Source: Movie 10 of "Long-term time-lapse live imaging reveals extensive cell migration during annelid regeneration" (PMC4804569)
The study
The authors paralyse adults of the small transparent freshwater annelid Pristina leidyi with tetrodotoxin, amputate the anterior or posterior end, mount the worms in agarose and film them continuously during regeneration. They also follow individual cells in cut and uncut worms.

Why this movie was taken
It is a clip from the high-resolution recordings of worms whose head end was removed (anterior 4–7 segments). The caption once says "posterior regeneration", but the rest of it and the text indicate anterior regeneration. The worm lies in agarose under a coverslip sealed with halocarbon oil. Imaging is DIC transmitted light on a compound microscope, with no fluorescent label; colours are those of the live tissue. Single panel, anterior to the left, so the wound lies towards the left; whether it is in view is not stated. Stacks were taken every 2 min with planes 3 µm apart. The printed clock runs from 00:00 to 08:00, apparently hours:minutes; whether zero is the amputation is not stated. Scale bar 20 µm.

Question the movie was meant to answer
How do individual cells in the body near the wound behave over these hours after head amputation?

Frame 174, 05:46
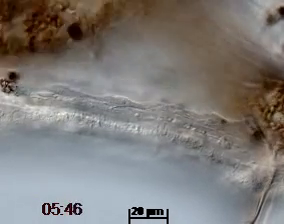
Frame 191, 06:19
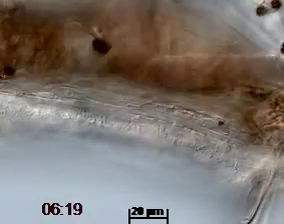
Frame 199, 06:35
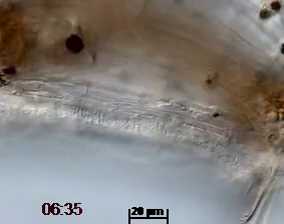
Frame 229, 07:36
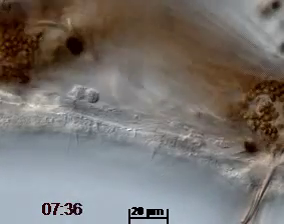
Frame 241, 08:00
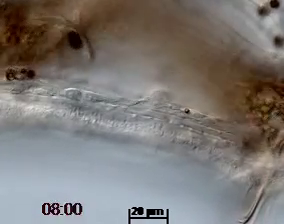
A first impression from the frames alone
A cell that has been crawling toward the wound stops, rounds up, divides and respreads in under an hour. Seen: a pale crawler advances until about 07:05, halts, and retracts its front and rear. By 07:32 it is a refractile sphere standing off the wall. By 07:36 two touching bodies lie in its place, and by 07:46-08:00 they flatten as two adjoining domes. Established: mitotic rounding and postmitotic respreading look like this. Inference: migratory cells can proliferate before reaching the wound, so migration and local proliferation need not be separate sources of regenerative cells. The authors' caption to an enlarged clip calls the event mitosis, so its place within a continuous migration track is the interesting part.

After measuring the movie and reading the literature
Crawling worm cell pauses, divides, and spreads again
In a worm regrowing its head, one cell crawling along the body wall toward the wound stops, becomes a ball, splits into two and flattens again within about 40 minutes, which the authors had already described, shown in a figure and put in two movies.

The main limits come first. This is one division in one worm, without a DNA label and without the full image stacks, so chromosome separation and unbroken identity are inferred.

The first reader's event is real. In a head-amputated Pristina leidyi, a pale spindle cell crawls along the coelomic face of the lateral body wall toward the wound, about 33 µm in about 38 min (frames 196-215). Wall landmarks hardly move over that time, so this is not drift. It nearly stops at about 07:09-07:15, a little later than stated. The wall itself jumps 4-7 pixels at frames 216-217 and gut veils frame 219, which limits the precision.

From frame 221 the cell gathers in its ends, humps, and is a sphere about 9.7 µm wide by frame 224. At frame 227 a narrow vertical ridge crosses it in 9 of 11 rows tested, against 0-3 of 11 in the neighbouring frames, as a metaphase plate would. It is one frame, and a plain maximum of the same filter is dominated by the sphere's edge. At 229 (07:36) there are two bodies, then two spheres of 7-8 µm whose summed volume is close to the parent's. They flatten into two domes with visible nuclei by 08:00.

The authors' clip changes focal plane at frame 226, which could reveal a hidden second cell. The split, however, comes three frames later within the new plane, and volume is roughly conserved. Respreading argues against death. Mitosis of the tracked crawler is the best reading (0.93).

It is not new. The source paper reports two such events in nine worms, concludes that sliders can divide while migrating to the wound, and calls it infrequent. Fig. 7e prints this exact event and points out the presumed plate; Movie 11 is the same stretch of film. In Hydractinia, labelled migrating stem cells had already been seen to stop, divide and resume.

Two findings limit the wider inference. Only one of about five crawlers visible in this film divides. The daughters show no net movement over the last 18 min, so the paper's 'continued migrating' cannot be seen in this clip, which is too short to contradict it. Whether such divisions are caused by amputation, or add meaningfully to the regenerate, is untested here, and no uncut control film is available.

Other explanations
1. Mitosis, but not of the crawler tracked before 07:09, including a rounded coelomocyte that landed there (0.04). For: frame 219 veil, wall jump, round hyalinocytes on the wall in Fig. 4g. Against: a single low cell before and after, and intermediate shapes at 221-223 in which the spread cell itself becomes the sphere.
2. No division: a second overlapping cell revealed by the focal-plane change (0.02). For: planes switch at frame 226. Against: the split comes at 229, within the new plane; parent volume roughly equals the two daughters together.
3. Apoptotic rounding and fragmentation, or another non-mitotic event (0.01). Against: two near-equal smooth spheres that respread with visible nuclei.

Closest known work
PMC4804569 (source paper, opened): same event, same conclusion; only my measurements are added.
PMC4421858 (Hydractinia head regeneration, 2015, opened): nearest other paper. Some migrating Piwi1+ cells 'stopped migrating, completed mitosis, and the two daughter cells resumed migration' (Fig. 5G, Video 2), with EdU and pH3; same behaviour, different phylum, labelled cells.
PMC5911572 (Capitella, passages opened): EdU-labelled proliferative cells migrate; fixed tissue, no live division.
PMC11014941 (Pristina cell atlas, passages opened): nothing on dividing sliders in those passages.
Left as new: nothing beyond the numbers.

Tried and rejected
Searched the whole movie for other rounded cells: the frame-224 sphere template scores 0.80-1.00 only at frames 223-228 (best elsewhere 0.70), and finds the known sphere, so a second conspicuous division in the shown planes is unlikely; the frame-227 template gave false matches at the picture edge (0.79-0.81) and was discarded. Arrowhead doubling in Movie 9 examined as an unreported division and rejected. Global drift estimate gave 3 px at frames 216-217 but local landmarks give 4-7 px; the landmark values replace it. First drift script failed on an argument error.

